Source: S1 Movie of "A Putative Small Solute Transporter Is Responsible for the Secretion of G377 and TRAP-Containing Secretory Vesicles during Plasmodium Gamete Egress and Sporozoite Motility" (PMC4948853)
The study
The authors study PAT, a putative small solute transporter of the rodent malaria parasite Plasmodium berghei, in the stages that pass between mouse and mosquito. They compare wild-type parasites with parasites lacking the pat gene. Gametocytes, the sexual precursor cells, sit inside mouse red blood cells, enclosed by a parasitophorous vacuole membrane and the red cell membrane.

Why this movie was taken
It is the wild-type reference for male gamete formation; a companion movie shows the mutant. A drop of infected mouse tail blood was placed under a cover glass, and gamete formation was induced by a temperature drop to 19 °C for at least 10 min before imaging. Single greyscale transmitted-light panel (the paper's related stills are DIC), with no visible fluorescent marker, on a widefield microscope with a 25x or 63x objective. 243 frames, 240 by 240 pixels. Frame interval and scale are not given, and no clock or scale bar is visible in the first and last frames.

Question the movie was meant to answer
How do activated wild-type male parasites behave over time, in shape, movement and relation to the host red blood cell?

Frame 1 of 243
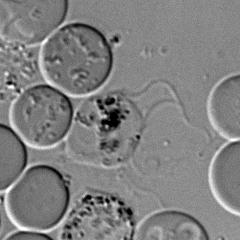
The male parasite at the centre is already exflagellating: thin, wavy male gametes extend from its body into the plasma beside it, several at once, some reaching about a cell width or more. From other work, cooling plus a mosquito-derived trigger (xanthurenic acid, or a pH rise as blood meets air) activates a male gametocyte, which replicates its genome three times in 10 to 15 minutes and assembles up to eight axonemes in its cytoplasm. It must also break the vacuole membrane and then the red cell membrane, using proteins discharged from secretory vesicles, so that the gametes can swim free to fertilise females. The study asks whether PAT is needed in these steps, and this wild type sets the norm.

The host cell has probably been opened, chiefly because the gametes already lie out in the plasma. The male also lacks the dense, haemoglobin-filled look of the neighbouring red cells, but paleness alone proves little: other work infers that much of the red cell cytoplasm is digested or lost before its membrane opens (PMC5824807). Only a faint outline remains, which could be a red cell ghost or the parasite's own surface. Its dark haemozoin, the crystals left from haemoglobin digestion, is clumped in the body. The pigmented cell below, with granules near its rim, is another parasite, possibly a female. One still cannot show beating, so motility and detachment are left for later frames.

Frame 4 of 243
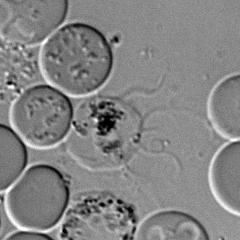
The male gametes are beating, which settles the motility question left open by the still. Each bends into a new shape from one frame to the next: the upper one goes from a broad arch to a short S-bend with its tip turned up, and those beside and below it re-curve as much. Their bases stay near the same margin of the body, so none has visibly detached. The bending is probably driven by axonemal dynein sliding microtubules, fuelled largely by glycolysis according to other work. The shapes change too much between frames to follow a wave's direction or give a beat rate.

The beating probably also tugs on the body. Its haemozoin clump shifts and rearranges, and its lower outline goes from flattened to rounded to angular while nearby red cells hold still. That pliant edge encloses a pigment-free area beside the pigmented mass, which fits a slack red cell ghost still around the parasite, though it could be the parasite's own cytoplasm.

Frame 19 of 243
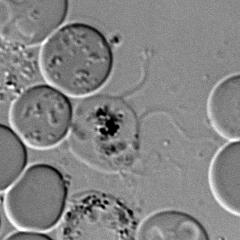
The male is still exflagellating without having released a gamete that I can follow. Its gametes beat from roughly the same three places, the upper margin, the side facing open plasma and the lower corner. The upper one alternates between curves and S-bends, while a lower one folds into a narrow loop before straightening out of it. The lower gametes are now faint, which could simply mean they have left the focal plane, so it is not evidence of detachment. Staying attached while bending this strongly suggests the axonemes are working but the final membrane separation is incomplete.

The dark haemozoin clump rocks back and forth, and pigmented material now reaches further into the lower corner beside the attached gametes. The outer edge alternates between rounded and angular, with the pigment-free area changing shape beside the pigmented mass. Gamete pulling probably drives this. It fits a parasite shifting inside a slack ghost, but deformable parasite cytoplasm remains possible.

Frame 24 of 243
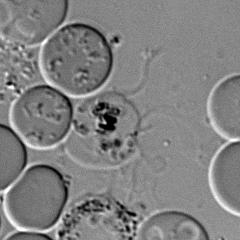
The male gametes keep beating without separating from the body, and the upper one repeatedly touches one small granular spot in the plasma. Its tip reaches the spot, swings beside it as the shaft kinks into an S, then returns with a thin strand reaching past it. The tip is not held throughout, so the gamete is probably brushing debris on the glass rather than being anchored there. The side gamete sweeps in long arcs as far as the neighbouring red cell before fading, probably out of focus. The lower ones swing from open plasma toward the pigmented cell below, pivoting near the same corner.

The body yields to what is probably their pull: its lower corner is drawn up, its outline rounds, and the haemozoin clump shifts. For a few frames a fairly straight boundary separates the pigmented mass from the smooth area, which modestly favours a parasite inside a slack ghost, though that boundary blurs again.

The pigmented cell below starts to change too: a tiny rounded bleb appears at its margin, with a dark granule at or in it. This could be an early membrane response of that cell to activation.

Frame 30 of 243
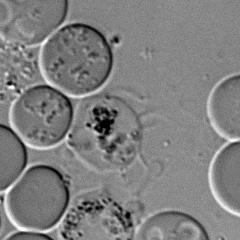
The upper male gamete leaves the granular spot. It still bows beside it at first, then within a frame or two lies lower, in shallow S-bends close to the body's upper margin, while the spot stays exactly where it was. This fits brief contact with debris on the glass, not firm adhesion. Its base remains at the body, so this is not release.

The side gamete shows its fullest reach, its long waves stretching nearly to the distant red cells before only a short stretch stays visible, probably through loss of focus. A lower gamete still trails from its corner toward the pigmented cell.

The body's lower margin becomes pointed, flattens, then draws into a straight slope, probably under changing pull. Pigment granules spread into the formerly smooth area and reach its edge by the neighbouring red cell, without a clear internal boundary. That weakens the slack-ghost reading: the area may be parasite cytoplasm, or ghost space the parasite has shifted into.

On the pigmented cell below, the small bleb bulges further out, so its membrane is probably swelling locally.

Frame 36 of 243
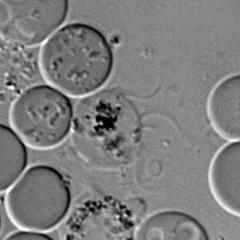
The male gametes keep beating without visible release, and the body shifts again under what is probably their pull. The upper gamete lies close to the margin, stretches into a long, shallow line over the plasma, then curls its outer part up, its base still at the body. The side gamete throws one long wave to the distant red cells, shortens to a stub as most of it probably leaves focus, then reappears as an arch. A second short strand beside its base suggests two gametes emerge there.

Inside, haemozoin granules gather against the neighbouring red cell and line up with the central clump, leaving a smooth crescent below a slanting border. The lower outline slopes, points and flattens independently of the pigment. This restores some support for a parasite sliding inside a slack ghost, though displaced granules within its own cytoplasm remain possible.

The pigmented cell below also changes. Its near margin peaks toward the male and its granules rearrange, which a passing gamete could cause. Its bleb has grown to roughly a third of a red cell's width and holds a dark granule against its rim, probably haemozoin, so the bleb seems open to that cell. It may be activated itself, so calling it female remains uncertain.

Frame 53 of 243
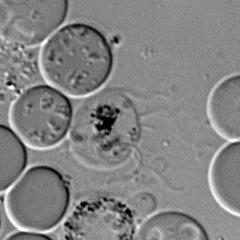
The male remains tethered to its beating gametes, and one more becomes visible. A strand curves between the body's lower margin and the pigmented cell, toward the uninfected red cell, while another leaves the lower corner at the same time. At least two lower gametes therefore exist, though the base of the first may lie under the body. By the end a doubled strand curves out from beside the lower haemozoin, crosses the body's outline and trails into the plasma; an axoneme may still run inside the parasite, or a gamete may cross over it. The side gamete spends most of the interval in long, shallow waves reaching the distant red cells, then only two short stubs stay visible at its base; that supports two gametes there and probably reflects lost focus, not release.

The body's lower margin rounds out, and a faint inner contour runs parallel to it. This modestly favours a parasite inside a slack ghost, though a gamete lying along the margin could look similar.

The bleb on the pigmented cell below keeps enlarging, to nearly half a red cell's width, and the granule in it moves from the rim toward the middle. It is possibly membrane swelling as that parasite or its host cell responds to activation, but its origin is unclear.

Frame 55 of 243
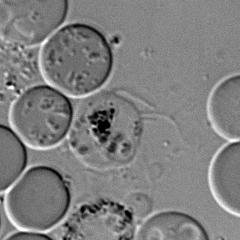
The male gametes go on bending and stay tethered, and the side pair is now the clearest sign that each exit point can carry more than one. Two parallel strands leave the body together at that margin, one short and one swinging into a long arch. This confirms that the earlier stubs were gametes seen only near their bases. The upper gamete goes from an arch to a nearly straight, doubled line close to the body, perhaps two gametes side by side or one with paired optical edges.

The doubled strand at the lower corner is gone within a frame, leaving faint traces toward the pigmented cell. It may have been a gamete crossing over the body, so a reading of an axoneme inside is insecure.

The haemozoin draws into a slanting wedge, and a curved inner border now wraps its lower end, again favouring a parasite within a slack ghost. However, dark granules beyond that border, by the neighbouring red cell, keep this unresolved. The bleb below keeps its size, with a granule still inside; two frames are too few to say whether its growth has ended.

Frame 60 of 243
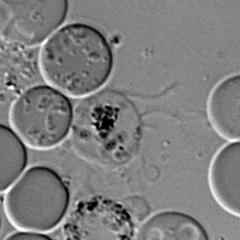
The male gametes still beat at full reach without letting go. The upper one peels away from the body's margin, passes through a kink and settles into a long, shallow wave with its tip turned up. It ends as a single line, so its earlier doubling was more likely paired optical edges than two gametes, though a forked look midway leaves a second possible. The side pair sends a wave almost to the distant red cells, with a short strand beneath it at the end.

Below the body, one gamete folds into a wide loop under the lower margin while another runs from the lower corner into the plasma at the same moment, so these are two separate gametes. The corner one then straightens toward the pigmented cell before fading, probably out of focus. The corner sharpens while this strand is stretched and rounds once it fades, which supports axonemal bending as the force deforming the body. The lower margin meanwhile flattens into a slope and granules shift upward. The inner border now merges with the outer outline at that corner, so ghost versus cytoplasm stays unresolved.

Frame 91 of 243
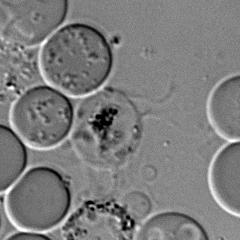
The male still holds its gametes at the same exit points despite vigorous beating, so final separation remains the unfinished step. The upper and side gametes repeatedly extend across the plasma, the side one sweeping from the distant red cells down toward the lower one. Two lower gametes are visible together, one from the corner and one curving between the body and the uninfected red cell, so they reach out on both sides of the pigmented cell before fading, probably out of focus.

The pigmented part of the body draws away from the lower margin beside the neighbouring red cell, leaving a smooth pouch between a distinct inner border and a thin outer outline, then partly blurs back. This suggests a parasite shifting inside a red cell ghost, although a dark patch at the pouch's upper end could mean that some cytoplasm remains there. The spread of exits counts against an intact ghost: in other work the red cell membrane opens at a single pore and then usually breaks into vesicles (PMC5824807), so gametes leaving on several sides would fit a torn membrane or the parasite's own surface better.

Beside it, a dark granule in the pigmented cell's bleb moves to the rim, fades and returns there. It may be haemozoin in a bleb continuous with that cell, or material lying over it.

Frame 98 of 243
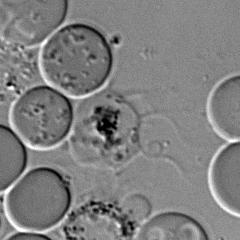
The lower male gamete turns its beat away from the pigmented cell and into open plasma, still without visible release. It first curves down to the bleb, then only an outer piece shows, seemingly separate from the body. One frame later a continuous strand runs from the body's lower margin toward the distant red cells, so that gap was probably lost focus. The upper and side gametes keep alternating between long arches and short stubs.

This swing probably does mechanical work at both ends. A small round vesicle that had rested in the plasma below the body moves up beside the gamete, swept along by flow or contact; its origin is unknown. The body's lower margin facing the gamete straightens into a slope, as if under tension.

The smooth pouch beside the neighbouring red cell persists while haemozoin granules shift along its upper border. That lends further support to a slack ghost, though fluid parasite cytoplasm could deform similarly.

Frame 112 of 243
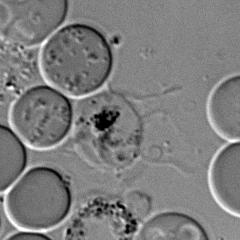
The male still beats without a visible release, and its parasite mass again pulls back from the slack envelope. The smooth pouch persists, and by the end a curved inner border bounds the pigmented part while the outer outline is drawn inward, narrowing the pouch to a crescent with streaks along it. The streaks could be membrane folds or a gamete lying there, so this supports a ghost without proving it. The side gamete reaches the distant red cells once, then fades; the lower one keeps swinging from the body's lower corner.

The small vesicle stays beside that corner while the gamete bends past it, so it is probably now stuck or tethered.

In the bleb, a dark granule appears near the middle, then moves to the rim. This favours haemozoin moving within a fluid-filled bleb, though it could lie over it.

The "red cell" beside the pouch has granules that rearrange inside a sharp, intact outline, so it is probably infected but unopened, contrary to my earlier wording.

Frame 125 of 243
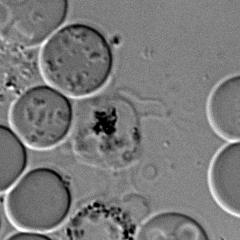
The male gametes keep beating without visible release, and the lower exit point now appears to carry more than one. Midway, one strand reaches the distant red cells while another runs from the body's lower corner toward the bleb. The second later stands out alone, then fades to a faint curve, probably out of focus. The upper gamete kinks sharply and ends beside the side gamete, though their bases stay apart.

The small vesicle drifts away from the body's corner toward the bleb, so it was not firmly stuck, as I suggested earlier; beating-driven flow or contact probably moves it.

The smooth pouch loses its clear inner border as the outline rounds and dark material occupies it again. The parasite has either slid back to fill a slack ghost or its cytoplasm has flowed there. In the lower body, a small ring persists with dark material shifting in or over it, possibly a pigment-holding vacuole with a tumbling haemozoin crystal. The bleb's granule leaves its rim again, without clear enlargement.

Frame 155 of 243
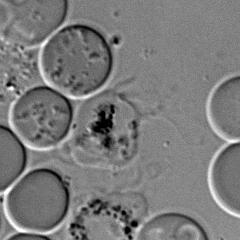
The male is still exflagellating without visible release, and its upper exit point now probably carries more than one gamete. Strands fork there early in the interval; by the end one lies near the adjacent infected red cell while another hugs the body's margin, reviving the second upper gamete I had doubted. The side pair keeps beating, its longer member arching toward the distant red cells. Faint lines also appear between the body and the red cells on its opposite side, possibly another gamete.

Inside, the small ring in the lower body repeatedly fills with a dark spot and clears while staying near the same corner. This strengthens the case for a haemozoin crystal tumbling in a vacuole, though focus changes could contribute. The smooth pouch returns with streaks across it, so earlier filling was reversible.

Below, the bleb's outline now appears to extend over more of the pigmented cell, with a granule inside. It may be part of a loosened envelope, although an overlying gamete could mimic its edge.

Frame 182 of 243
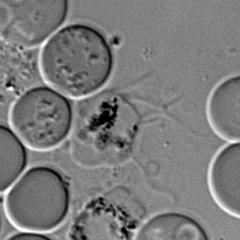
The male still holds its gametes, and this interval ends with the fullest set seen at once: about five. Two leave the upper margin, one running past the adjacent infected red cell, the side pair crosses them in the plasma, and a long lower one trails from the body's corner. That supports two gametes at both the upper and side exits, though crossings make the count uncertain. It remains below the eight a male can make, so others may be out of focus, unemerged or already gone. No release is visible.

The lower corner ends drawn into a point where that gamete leaves, again consistent with axonemal pull. Haemozoin withdraws upward, leaving a smooth pouch across most of the lower body inside a thin, notched outline, which favours a slack ghost without excluding clear cytoplasm. The dark spot near the small ring shifts inward, so the crystal may not be confined to one vacuole.

The bleb on the pigmented cell flattens, then shows a small arched contour; its envelope is probably pliant, though an overlying gamete could look similar.

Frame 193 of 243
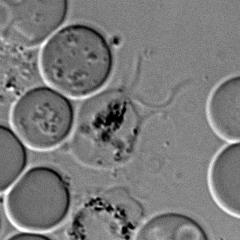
The male's upper gametes swing through their widest turn yet while staying attached. They first point into open plasma beside the adjacent infected red cell, then a rounded loop rises from the body's upper margin. Two frames later the loop is gone and a strand stands upright there, with a second in an S-bend toward the distant red cells. The loop was therefore probably a folded gamete, although a brief membrane bulge is possible. A dark granule, separate from the main pigment clump, lies under the loop and then shifts along the upper margin to the base of the upright strand. A shorter side strand still arches from its own exit.

The lower gamete bends around the small vesicle, then fades. Its departure cannot be traced, so loss of focus remains likelier than release. The body's lower corner relaxes from a point into a smooth curve as that strand fades, again linking its shape to axonemal pull.

The haemozoin clump shifts toward the upper exit, and clear space opens on the side facing the infected red cells, within a rounder outline. This fits a parasite moving inside a slack ghost. However, a dark granule now lies near the lower margin of the pouch, so that region may hold parasite cytoplasm or shed pigment.

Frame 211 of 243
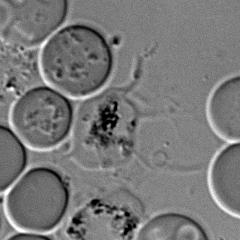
The upper male gamete becomes caught at the granular spot and appears to pull the body toward it. Its shaft is drawn out almost straight to the spot, a free end reaches beyond, and the body's upper margin is tented at the shaft's base. The shaft briefly looks detached, then runs unbroken to the body again, so this is not release. The dark granule that lay at this exit is gone, and within a frame a similar one sits partway along the shaft, where it stays, just short of the spot. It was therefore probably carried out from the body, perhaps haemozoin, though debris picked up at the spot remains possible. The nucleus is less likely, since in other work it is coiled tightly along the axoneme rather than forming a lump (PMC10719364).

The lower gamete returns, which supports lost focus rather than release when it faded. It bends first toward the pigmented cell, then into a long line from the body's corner past the vesicle toward the distant red cells.

The smooth pouch stays largely clear, but its outline buckles beside the neighbouring infected red cell. A thin line finally crosses it from the haemozoin to the flattened lower margin, perhaps a membrane fold, a cytoplasmic strand or a gamete. A granule remains near that margin while the main pigment shifts, so the pouch may not be just an empty ghost.

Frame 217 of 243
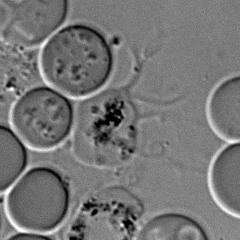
The male is still exflagellating without visible release, and its upper exit now seems to carry three gametes. One shaft runs to the granular spot; another leaves that shaft near its dark granule and bows beside the adjacent infected red cell; a third arches over the plasma from just beside the first two. This third gamete curves down to meet the side strand in a nearly closed loop, then straightens into one long shallow wave while the side strand stays short. Two closely bundled gametes would explain the first pair, though the branch's own base is not visible. The dark granule on the shaft shrinks from a thickening to a small dot without leaving it, probably through turning or a focus change. The lower gamete curls down, re-extends and fades, probably out of focus again.

The thin line across the pouch does not persist, arguing against a fixed cytoplasmic strand. The buckled outline smooths into a rounded slope, while the granule sharpens at the lower margin and then shifts inward, independently of the main haemozoin clump. The pouch is therefore probably fluid-filled, but a granule inside it fits either fluid cytoplasm or pigment shed into a slack ghost.

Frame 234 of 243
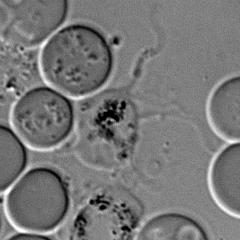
The male is still tethered to beating gametes, and the upper one remains caught partway along its shaft. Its base stays on the body, the dark granule lies just short of the granular spot, and beyond the spot a long free end swings from a shallow curve into an S-bend. A second strand again leaves the shaft beside the granule and bends toward the adjacent infected red cell while that free end is visible, which strengthens the case for two gametes bundled there. The granule lengthens into a streak and contracts again, as loose pigment or a tumbling crystal might. The third upper gamete curls into a hook, and the side gamete later throws a long arch toward the distant red cells. With the lower one, at least five gametes are visible together. The lower one reaches out, then turns sharply downward as the small vesicle shifts the same way, probably pushed by contact or flow.

The pouch's envelope buckles again beside the infected red cell, while an inner border reappears around smooth space and its round dark granule fades. This modestly favours a slack ghost. A faint line outside that notch could be a membrane fold or another gamete.

Granules repeatedly enter and leave the bleb below, supporting its continuity with the pigmented cell, though overlap remains possible.

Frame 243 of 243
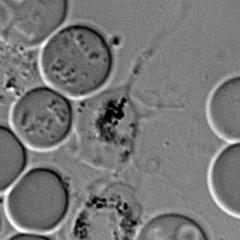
The male ends the movie still exflagellating, with no release I can follow: its axonemes work throughout, but the gametes stay tethered. The shaft carrying the dark granule fades near its base, then runs unbroken to the body again and straightens past the spot, far into the plasma. The strand beside the adjacent infected red cell reappears together with that far end. Another gamete arches from the same upper margin, then bends down until its outer part lies straight above the shorter side strand, which supports three at the upper exit. The lower gamete is only a faint trace.

In the lower body, one dark spot becomes a ring, then two granules, then blurs. This fits haemozoin crystals tumbling in a fluid-filled vacuole. The pouch rounds out, then its outline kinks again beside the infected red cell, whose own edge stays firm. The male's host cell has probably been opened, since its gametes beat in the plasma. Whether the pouch is a slack ghost or clear cytoplasm of the residual male cannot be settled without a membrane marker.

The bleb below peaks, skews and rounds into a dome as nearby pigment shifts, so its envelope is pliant, perhaps pushed by passing gametes. That cell's sex remains unknown.

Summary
An activated male gametocyte builds axonemes in its cytoplasm, and their beating drives the gametes out through its surface once the vacuole and red cell membranes have opened. This male is already exflagellating in frame 1, so genome replication, axoneme assembly and the start of egress happened before imaging. Bending is clear by frame 4 and persists to frame 243. The gametes keep returning to an upper, a side and a lower corner exit, and another curves below the body from about frame 37. About five are visible together at frames 182, 229 and 231, and none can be followed to release; fading probably reflects lost focus. In other work, beating itself helps complete cytokinesis and free the gametes (PMC4150949), a step unfinished here.

The beating probably pulls on the body, whose lower corner sharpens and relaxes with the adjacent gamete (frames 60, 182 to 193) while haemozoin shifts inside. The upper gamete brushes a granular spot early (frames 9 to 11 and 19 to 25) and is caught there from about frame 194. The body's upper margin is then tented toward it and the pigment leans the same way to the end. A smooth pouch opens and refills (frames 64 to 155) and stays largely clear later. Times are frame numbers because the interval is unknown.

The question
The movie answers this partly. It is clear on shape and movement: the activated wild-type male extends several long gametes that bend vigorously while attached, and its body deforms and its pigment rearranges (frames 1, 4, 98, 182, 243). The relation to the host is less certain. The gametes reach open plasma, so membranes no longer block them at the exits. Paleness does not prove opening, because the trapped male in the companion mutant movie is equally pale. The pouch (frames 91, 112, 182) could be a slack red cell ghost or clear cytoplasm of the residual male. Exits on several sides fit a torn membrane better than an intact ghost with one pore, the stage described in other work before the membrane breaks into vesicles (PMC5824807). A small vesicle stays near the lower corner and could be such a remnant. The movie does not show membrane rupture, gamete release or fertilisation, and one male cannot give a rate.

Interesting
1. The gametes emerge repeatedly from a few sites, with probably two at the side exit (frames 55, 182) and three at the upper exit (frames 217, 231, 242), two of which may be bundled. The parasite may have local weak points, or axonemes may leave in groups. Confidence is moderate. Labelled tubulin and red cell membrane, imaged in three dimensions in isolated males, would test this.

2. A dark granule at the upper exit (frame 193) seems to move onto the gamete shaft (frame 194) and stays there to the end. It may be haemozoin drawn out with the gamete, or debris from the spot. Confidence is high that the shaft carries it, low to moderate on its origin. Faster imaging, polarised light for haemozoin and a DNA label would separate these.

3. The pigmented cell below starts a bleb at about frame 22, which reaches nearly half a red cell's width by about frame 58 and broadens into a pliant dome after about frame 130, with granules apparently entering it. Its vacuole or host membrane may be loosening during its own activation. Confidence is high that it changes, low on the cause. Sex-specific reporters and membrane markers, with unactivated controls, would help.

4. Two neighbouring granular red cells keep sharp outlines while their granules rearrange (frames 1 to 243). In the smaller cell the pattern is almost wholly reshuffled within 50 frames, in the larger about half persists, and an uninfected cell barely changes. They could be asexual stages, gametocytes that have not egressed, or reticulocytes with inclusions. Confidence in the movement is high. Stage reporters, granule tracking and energy depletion would separate these.

